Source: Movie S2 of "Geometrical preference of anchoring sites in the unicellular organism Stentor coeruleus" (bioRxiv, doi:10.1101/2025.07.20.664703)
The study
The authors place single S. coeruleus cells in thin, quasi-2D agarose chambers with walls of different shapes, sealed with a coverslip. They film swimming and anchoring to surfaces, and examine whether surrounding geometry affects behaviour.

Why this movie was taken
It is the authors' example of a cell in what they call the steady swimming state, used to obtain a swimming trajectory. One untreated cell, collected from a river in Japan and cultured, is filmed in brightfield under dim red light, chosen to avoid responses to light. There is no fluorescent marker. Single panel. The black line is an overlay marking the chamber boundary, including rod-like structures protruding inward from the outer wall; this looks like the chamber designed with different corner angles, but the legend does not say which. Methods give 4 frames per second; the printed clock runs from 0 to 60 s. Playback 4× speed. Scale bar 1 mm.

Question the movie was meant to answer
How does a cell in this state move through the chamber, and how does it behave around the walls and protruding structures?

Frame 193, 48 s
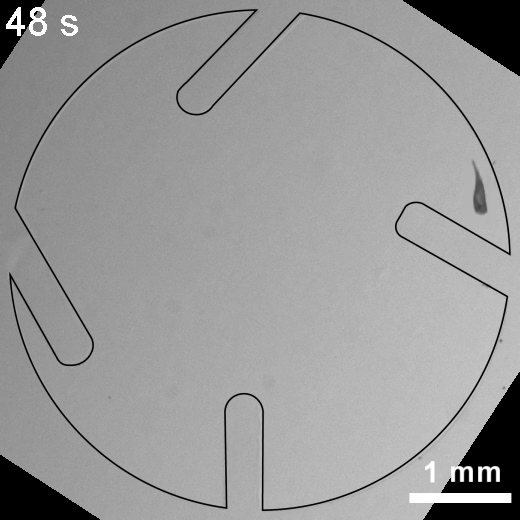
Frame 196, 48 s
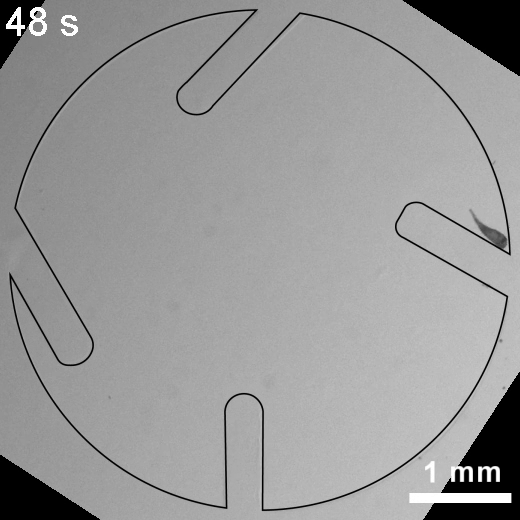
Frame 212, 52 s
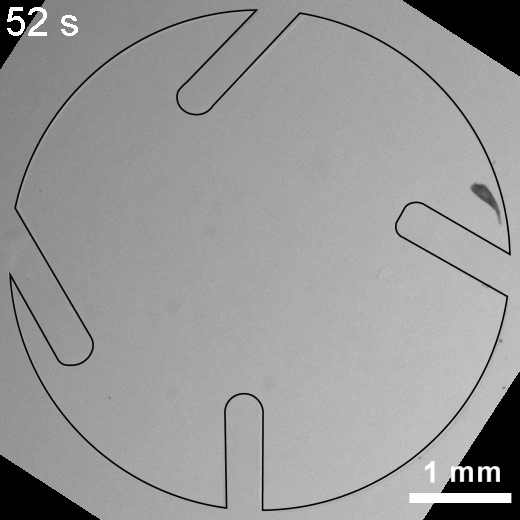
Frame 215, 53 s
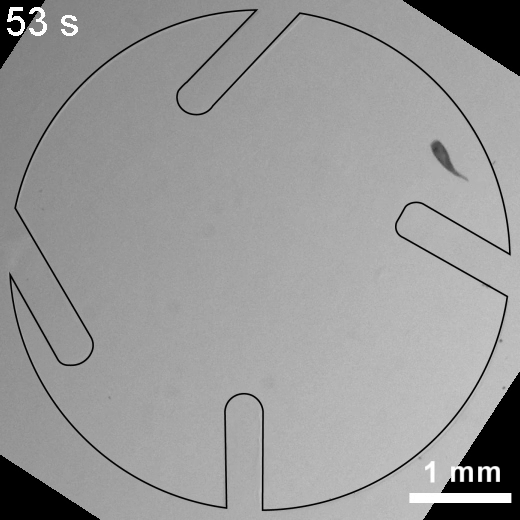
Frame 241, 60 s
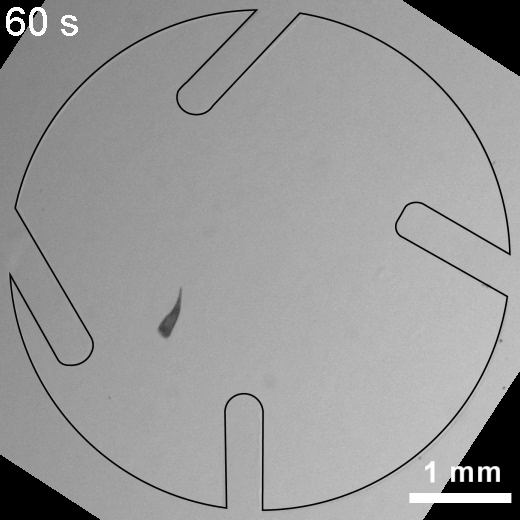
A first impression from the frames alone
Swimming cell folds into a hook and turns round in a space shorter than itself. Seen: the tail lies along the rod flank while the front climbs the outer wall, the body folds sharply (clearest in frame 206), and the cell leaves anterior-first after nearly 180° of turning, with no visible whole-cell retreat or shortening into a ball. Afterwards it straightens and cruises. Known: Stentor has longitudinal contractile myonemes and a flexible cortex, and attached cells can bend away from a stimulus. Inference: this is either passive buckling under ciliary thrust between two walls or active bending by one-sided myoneme contraction. The second would be a steering mechanism in a swimming cell that is distinct from ciliary reversal.

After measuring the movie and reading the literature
Swimming Stentor folds to turn in a corner
Once in ten wall contacts, a swimming trumpet-shaped single cell caught in a sharp corner bent its body by about 90 degrees and swam out head-first within a space shorter than itself; wall-driven folding of this kind is already described in Paramecium, and its cause in this cell was not tested.

What cannot be settled comes first: this movie has no record of calcium, force or cortical stripes, so it cannot show whether the fold is passive or active. The event itself is real, but it is one event in one cell: one of ten wall contacts, and one of two visits to this corner.

On the second visit the tail of the swimming Stentor comes to lie along the rod, its front slides up the outer wall, and the body folds into a hook and leaves front first. The bend grows from 8° to 85-92° over about two seconds and falls to 10° within about 0.75 s as the tail comes off the rod. A second segmentation gives the same peak. The other nine contacts reach at most 39°, and open-water swimming at most 41°. Outlines from frames 203 to 209 span 40 pixels, against a 55-pixel cell, and motion along the body is forward throughout, while the same measure detects backward swimming on the first visit.

'No shortening' is too strong. Projected area falls by 11-21% depending on the segmentation. A similar fall occurred on the first visit without folding, and it is well short of the 39% in Movie S11, where contraction is reported.

Bending by the cell's own thrust between two walls is the more likely cause: slow growth while stalled, a bend below the 128° of full wall alignment, and relaxation on release. Three measurements count against it. The front turns 24° past the wall direction while the body is still bent. The cell bends up to 41° away from walls. In S11 a sharp fold comes with contraction. The two visits differed in entry direction, but one event each cannot establish that entry sets the outcome.

None of the five other movies opened shows a forward-only sharp fold without strong contraction. Movie S6 comes nearest in being a forward turn round a 90° corner, with a bend of at most 32°.

The paper plots this track in Fig. 3C without body shape, maps backward swimming in corners in Fig. S3, and shows corner contacts in Figs S9 and S11. The passages read do not mention folding. The nearest known result is the Paramecium somersault, in which cells slide along two channel walls, buckle, reorient and relax. What remains new is a single example in Stentor in an acute corner. The proposed steering mechanism is untested.

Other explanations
1. Active one-sided myoneme contraction (about 17%). For: contractile myonemes (established); open-water bends; front turns off the wall while bent; the preprint suggests uneven myonemes may tilt the oral plane. Against: slow onset, release with the tail.
2. Partial contraction softening or rounding the front, plus wall-driven bending (about 20%). For: front rounds as area drops (200-204); S11. Against: full re-extension within about 1 s; an equal area drop on the first visit gave no fold.
3. Projection of an out-of-plane tilt as sole cause (about 3%). Chamber 0.3 mm thick, so some tilt is possible in 200-204; 209-211 show a clear in-plane hook.
4. Ciliary reversal: not seen in this turn; seen on the first visit.

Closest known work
PMC4541324 (Jana et al. 2015, Paramecium somersault; opened): same: slides along two walls, buckles, reorients, relaxes as the front moves on; kinks in narrower channels; a fraction of swimming power suffices. Differs: Paramecium, parallel channel narrower than the cell. Left as new: one such event in a conical, contractile Stentor in a 52° corner, beside one non-folding visit.
PMC9663998 (Echigoya et al. 2022; passages read): bending during adhesion in Stentor; differs: anchoring, not a turn in steady swimming.
Source preprint (opened): collision, contraction, backward swimming; no folding in the passages read.

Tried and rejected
First segmentations lost the cell under the overlay line; replaced. Frame 209 and S11 frames 20-24 give unreliable centrelines, judged by eye. S3 bends above 40° come mostly from rounded cells with poor centrelines; frames 2-4 show a real tail bend of 36-47°. Dropped: 'no shortening'; 'entry angle sets the outcome' (one event each); 'bend fully set by the walls' (front passes the wall direction). Duplicate-frame artefact rejected.

